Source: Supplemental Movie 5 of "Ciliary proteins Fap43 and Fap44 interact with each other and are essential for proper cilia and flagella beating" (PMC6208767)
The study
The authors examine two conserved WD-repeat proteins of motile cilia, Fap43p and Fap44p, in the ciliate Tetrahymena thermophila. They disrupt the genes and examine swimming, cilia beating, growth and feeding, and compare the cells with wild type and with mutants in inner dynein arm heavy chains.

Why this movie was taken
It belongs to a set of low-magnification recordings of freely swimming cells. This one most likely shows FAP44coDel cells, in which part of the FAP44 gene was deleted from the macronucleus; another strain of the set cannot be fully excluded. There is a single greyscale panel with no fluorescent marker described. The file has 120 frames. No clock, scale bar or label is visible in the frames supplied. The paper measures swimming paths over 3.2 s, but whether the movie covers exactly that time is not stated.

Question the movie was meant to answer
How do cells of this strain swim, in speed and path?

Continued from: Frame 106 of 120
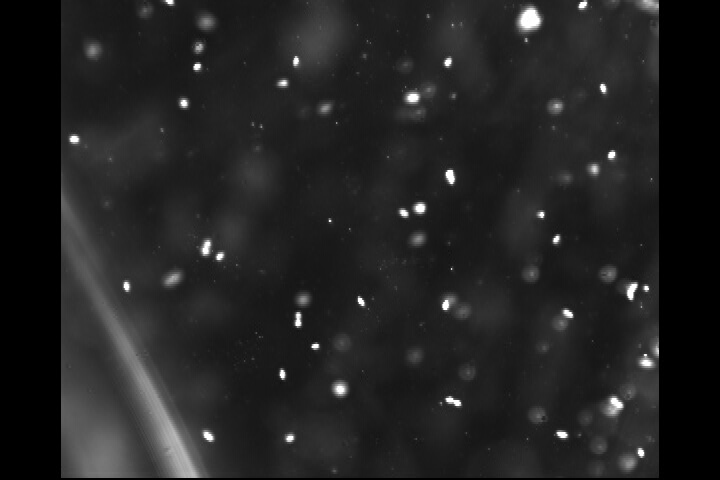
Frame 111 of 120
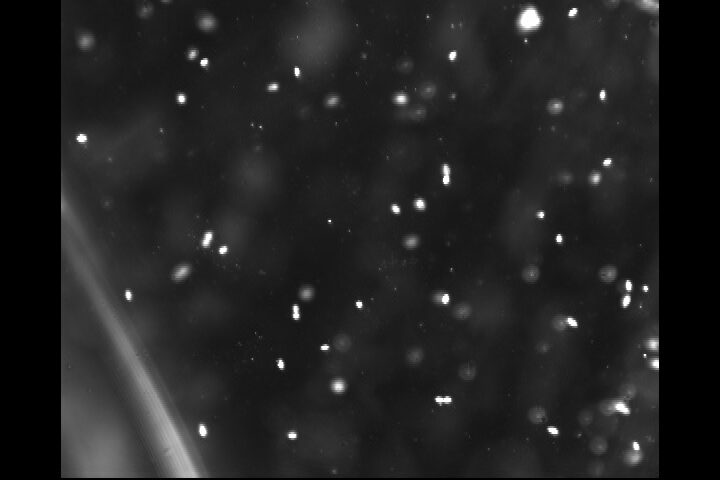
The cells come through both frontal meetings still swimming, with no visible pause. At the crowded edge, the bent rod briefly becomes a broad, compact body, then stretches into two near-upright cells with a clear gap. Right of centre, the outline stays about one cell long for a few frames, then opens into two lobes in line. In each pair one cell is clearly larger, about one and a half times the outline area of the other at the crowded edge, and the larger one comes out on the far side, still heading the way it came. That identifies these meetings as passages, probably at slightly different depths, because two cells that bounced back would have kept their original sides.

A blurred swimmer crosses behind a sharp one without deflecting it, an independent example of separation in depth. High in the field, the circling cell blurs as it heads back, probably leaving the focal plane. Near the curved border, the compact cell and its partner widen their gap slightly, again favouring independent swimmers.

The tandem body at the lower crowded edge swings from oblique to flat while gaining about half its two-lobed length, its narrow waist still joining the lobes. Coordinated thrust persists; no I1/f-specific fault can be isolated.

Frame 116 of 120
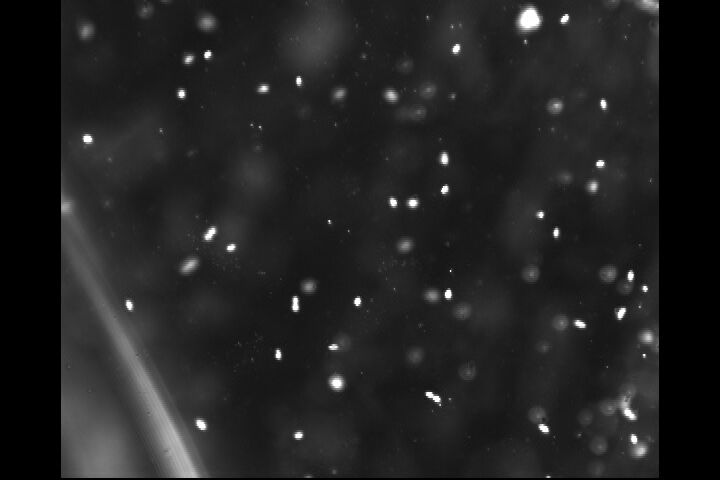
The cells leave both frontal meetings at an even pace. Right of centre, the two near-upright bodies move apart frame by frame, each by about a body length, and the crowded-edge pair separates in the same way. The larger and smaller member of each pair keep their lines of travel, without the pause and reorientation that usually end an avoiding reaction, so both meetings were passages.

The tandem body at the lower crowded edge tilts from flat to oblique while gaining about half its length, its lobes still joined, so coordinated oblique thrust continues. The compact cell near the curved border and its partner widen their gap further, as expected of independent swimmers.

High in the field, two neighbours slide past each other in opposite directions. Not all cells swim straight: the isolated one beyond the central two-lobed body keeps wheeling in a loop about one body length across, with little net progress. A few compact bodies stay put. Forward swimming with a wobble thus persists in most cells; any effect of I1/f disturbance on speed needs a wild-type comparison.

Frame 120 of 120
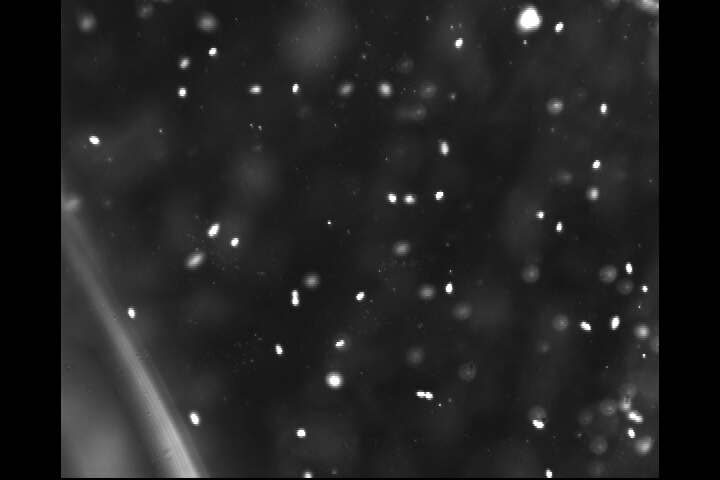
Most cells end as they began, driving forward on independent courses with their axes still swinging. The pair right of centre and the crowded-edge pair keep separating after their frontal meetings, with no delayed reversal. The tandem body swings from oblique back to flat while gaining about half its length, its waist intact, so if it is a divider, it does not separate within this movie. Near the curved border, the compact cell and its partner now advance in parallel without widening their gap. The isolated circling cell has come right round its small loop and is again tilted as it was before it began to turn.

Overall, this strain keeps sustained propulsion with a wobble that fits helical swimming. Most paths are nearly straight or gently curved, but a minority of cells turn sharply, double back or circle, and these turns occurred without a visible collision. I saw no clear backing-up. If these are FAP44coDel cells, disturbing the I1/f tether does not abolish coordinated thrust; intact outer arms and the other inner arms probably supply it. Uneven thrust around the body could explain the circling, but altered ciliary bending can only be tested by high-speed imaging of cilia.

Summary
Each Tetrahymena swims by beating hundreds of cilia in rows. Dynein arms slide the microtubule doublets, and oblique power strokes normally push the cell forward while it rolls along a helix. Fap43p and Fap44p probably belong to the tether complex of the I1/f inner arm, whose main known role is in shaping the bend.

No frame shows a clock, so I give times as frames. By frame 12 cells were advancing along their own axes in different directions while fine specks hardly drifted, so the cells drove themselves. From frame 20 on, many axes swung rhythmically during advance, commonly about once every 7 to 15 frames, which fits helical swimming. One cell high in the field doubled back near frames 40 and 61 and turned again near 97, and another circled from about frame 90. Cells met or overlapped at frames 62-86 and 101-116, then passed without a clear recoil. By frame 120 propulsion had not visibly failed, and a two-lobed, possibly dividing body still had its waist. Coordinated thrust therefore persists. Outer arms and other inner arms probably supply much of it, but the cilia are unresolved.

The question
The cells swim forward slowly. A typical swimmer gains about 0.8 body length per six frames. The flat-lying swimmer (frames 1, 42, 74, 96) is the fastest followed, about one and a half times the typical pace, and a few bodies stay put. In a companion recording of the same set, with the same frame count and similar cell size, cells cover about twice the distance per frame on straighter paths. It is probably the wild type, but it is not labelled here and equal frame rate is assumed. If so, this strain swims at roughly half normal speed.

If 120 frames span 3.2 s and cells are 50 µm long, typical speed is very roughly 260 µm/s. Wild-type cells averaged 388 µm/s in a similar assay (PMC12399478). The absolute figure depends on an unknown scale, so the side-by-side ratio is the better guide.

Most paths are nearly straight or gently curved with a wobble. In about a quarter of the long tracks (11 of 40, some possibly mixed up at crossings) the smoothed heading varied by more than 90 degrees, against 2 of 27 in the companion recording. Two-lobed bodies are not generally slow: the tandem body (frames 42, 74, 96, 120) outpaces nearly all other swimmers, the one overtaken at frames 62-86 is average, and the one near the lower edge is slow.

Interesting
First, the wobble is tight. In the clearest tracks the cell advances only about 1.6 to 2 body lengths per cycle, and the tandem body holds about 11 frames per cycle over some ten cycles. Published wild-type pitch is about 129 µm (PMC8531007), or 2.6 lengths for a 50 µm cell. The cells may lose more forward thrust than roll, as a changed bend direction could cause. My confidence is low, because image blur lengthens cells and the scale is unknown. Three-dimensional tracking with wild type at the same scale would test it.

Second, some cells turn without meeting anything (frames 34-45, 57-69, 88-120), and one turned about a right angle just after an encounter (frames 98-104). Uneven thrust around the body is a possible cause; spontaneous ciliary reversal is another. I am sure of the turns, not of the cause. High-speed imaging of cilia in turning cells would test it. By contrast, in the two frontal meetings (frames 101-116) the larger cell emerged on the far side with its heading unchanged, so these were passages, most likely at different depths.

Third, several faint, round, ring-edged discs hold position throughout (frames 1-120). They could be immotile or dying cells, or debris. I am sure they stay put, but not what they are. Refocusing and a viability dye, in mutant and wild type, would test it.

